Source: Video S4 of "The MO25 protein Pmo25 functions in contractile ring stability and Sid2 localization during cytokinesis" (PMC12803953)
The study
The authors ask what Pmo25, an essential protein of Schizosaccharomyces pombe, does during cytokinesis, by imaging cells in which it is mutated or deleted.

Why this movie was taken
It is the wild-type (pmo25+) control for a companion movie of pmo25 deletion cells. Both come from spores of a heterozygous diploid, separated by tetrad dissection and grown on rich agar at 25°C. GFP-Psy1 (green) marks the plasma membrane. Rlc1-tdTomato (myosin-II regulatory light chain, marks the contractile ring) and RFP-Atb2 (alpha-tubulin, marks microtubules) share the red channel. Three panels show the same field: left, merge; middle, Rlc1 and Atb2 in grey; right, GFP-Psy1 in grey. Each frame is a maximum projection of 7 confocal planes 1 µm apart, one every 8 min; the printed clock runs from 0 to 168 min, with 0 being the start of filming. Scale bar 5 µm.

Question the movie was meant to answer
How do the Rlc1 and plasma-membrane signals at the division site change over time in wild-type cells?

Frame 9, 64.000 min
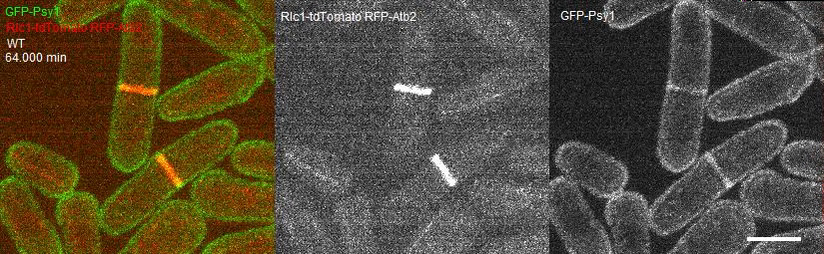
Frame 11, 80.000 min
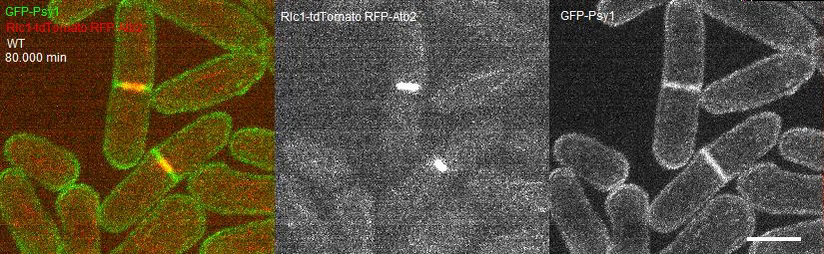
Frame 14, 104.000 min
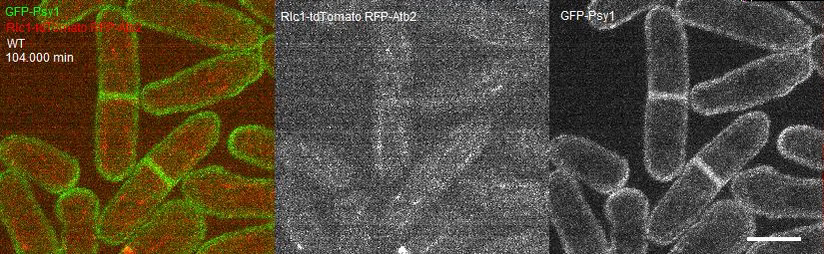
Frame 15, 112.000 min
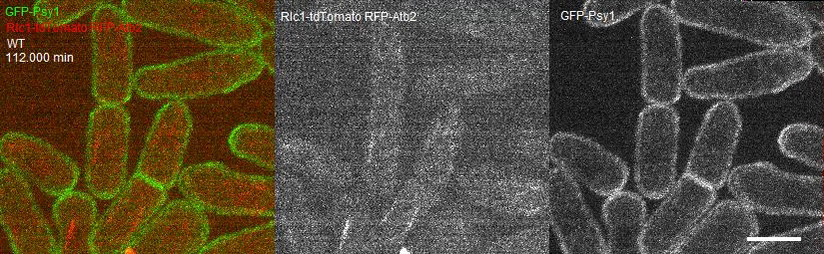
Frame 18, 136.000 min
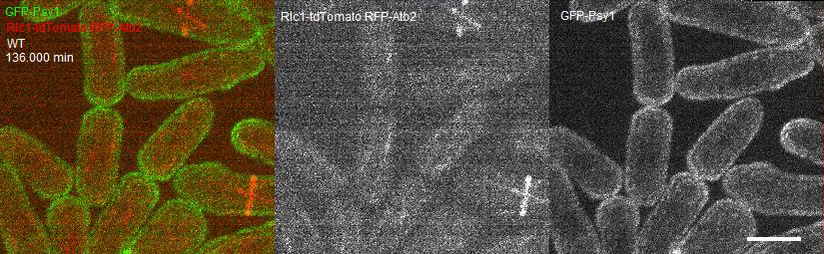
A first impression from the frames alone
Separation of one pair may bend its neighbour's septum and bias which side opens first. Frames: between 104 and 112 min the upright pair separates, its total length increases by very roughly 1.5-2 µm as both new ends bulge, and its lower daughter is driven toward the oblique pair near the division plane. In the same interval the oblique pair's upper daughter pivots about 30°; its corner rounds on the side away from the upright pair, while the facing side stays hinged. It swings back by 120 min, when this pair also separates. Inference: a push at the middle of the oblique pair would act like three-point bending, putting the far side in tension so that weakened wall fails there first. Turgor-driven expansion of one new-born pair could thus set the geometry, perhaps the timing, of a neighbour's separation. Uneven glucanase digestion is the main alternative, and this is one coincidence.

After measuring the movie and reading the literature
Yeast pair opens like a hinge beside neighbours
A dividing yeast pair hinged open on one side in the same 8-minute step in which a touching pair sprang apart, but two other pairs also kinked or hinged with no neighbour seen separating, so the neighbour's part in it is untested and not needed to explain it.

Fission yeast daughters part when the wall around the septum is digested and turgor rounds the new ends. The first reader saw one pair hinge open beside another that had just sprung apart, and proposed that the second pushed the first. The tests this needs (order of events, force, isolated pairs, enzyme imaging) cannot be run on these movies.

The description is right, for one event. Between 104 and 112 min the upright pair lengthens from 16.0 to 17.7 µm, mostly at its lower end. In the same interval the oblique pair's upper daughter pivots 29° while its sister's wall stays put. The far corner rounds and the near corner remains joined; by 120 min the pair has parted and the daughter has swung back 18°. Wall angles of unopened cells vary by about 5°, so the pivot is real.

The cause is untested, and a newborn pusher is not needed. Of three hinging or kinking pairs measured, two had no neighbour seen separating. The left pair's daughters go from 7-15° apart to 26° in frame 7, one corner rounding first. In mmc9, filmed every 1.5 min, a septum disc becomes a V in one step while the adjacent septum stays closed. One of the three separations in the main movie, the upright pair, stayed straight. Timing is ordinary: both pairs lost Rlc1 between 88 and 96 min and opened 8-24 min later, against a published mean of 16.2 min.

Several results do not favour my reading. The opening side is the one a push predicts. The septum had already tilted 6° over the two intervals before opening. The left pair's kink is smaller than 29°, and its field is cropped. All three hinging pairs touch neighbours. The contacted flank barely moved (about 0.16 µm, within drift), but it is backed by another cell and could carry force without moving. Reverse causation is also open.

I favour uneven wall failure with a swing shaped by crowding, at about 70%, and give the specific neighbour effect about 10%. Both are inference.

The passages and figures I read (Figs 1, 2, 7) time separation but do not describe opening side, hinge or neighbours. The nearest opened paper, PMC4999543, reports hinged separation, an effect of confinement and possible loading by adjacent snapping, in actinobacteria. What is left as new is one possible fission yeast case. Imaging every 30 s, with isolated and touching pairs, would decide it.

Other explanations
(a) The expanding upright pair's push set the opening side (first reader): 1 of 1 candidate event agrees in direction and interval, but order and force are unmeasured, contact is off the septum, and 2 of 3 hinging pairs lack such a pusher. About 12%. An effect on timing: about 3%; 8-min sampling would miss a shift of a few minutes. (b) General contacts bias the side or swing: the right-hand neighbour touches the pivoting daughter near its opening corner in frames 14-16, and an elongated neighbour touches the left pair's lower daughter on its opening side. About 20%, a sub-case of the best explanation. (c) Uneven glucanase delivery: untested, no enzyme imaged here; compatible with the best explanation. (d) Reverse cause, the oblique pair opening first: about 5%, not excluded at 8 min. (e) Drift or imaging artefact: under 2%, since 29° far exceeds the error.

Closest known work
PMC4999543 (opened in passages; actinobacteria): daughters stay joined at an asymmetric hinge after mechanical rupture, rods take a V shape, confinement raises the share of straight separations, and in sporulating Streptomyces adjacent cells snapping may load the next septum. Same: one-sided hinge, role of confinement, one snap loading another. Differs: bacteria, milliseconds, chain within one hypha. Left as new: only a possible case between touching separate pairs of fission yeast, seen once and untested. PMC12607732 (abstract opening only, not opened): wall-stress model of scission in S. aureus. PMC12803953 (opened in passages): separation timing and Eng1, no geometry. Turgor-driven rounding of new ends in fission yeast is established knowledge; my searches did not return the primary paper. No paper on neighbour-biased opening in fission yeast in 9 searches.

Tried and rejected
Watershed segmentation held for the upright pair and upper oblique daughter but leaked for the lower daughter and several neighbours, so wall-line fits were used. The displacement of the flank and septum, which I first read as evidence against a push, is within reference-cell movement and is now called neutral. Timing shift from Rlc1 loss: none seen, coarse sampling. mmc9: daughter angle not measured in degrees, only the shape of the division-site signal; its threshold was fixed by area fraction, with frames 1-4 as the closed control; other separations in that movie were not counted. Opening side against contacts: not testable with three pairs, none free of contact.

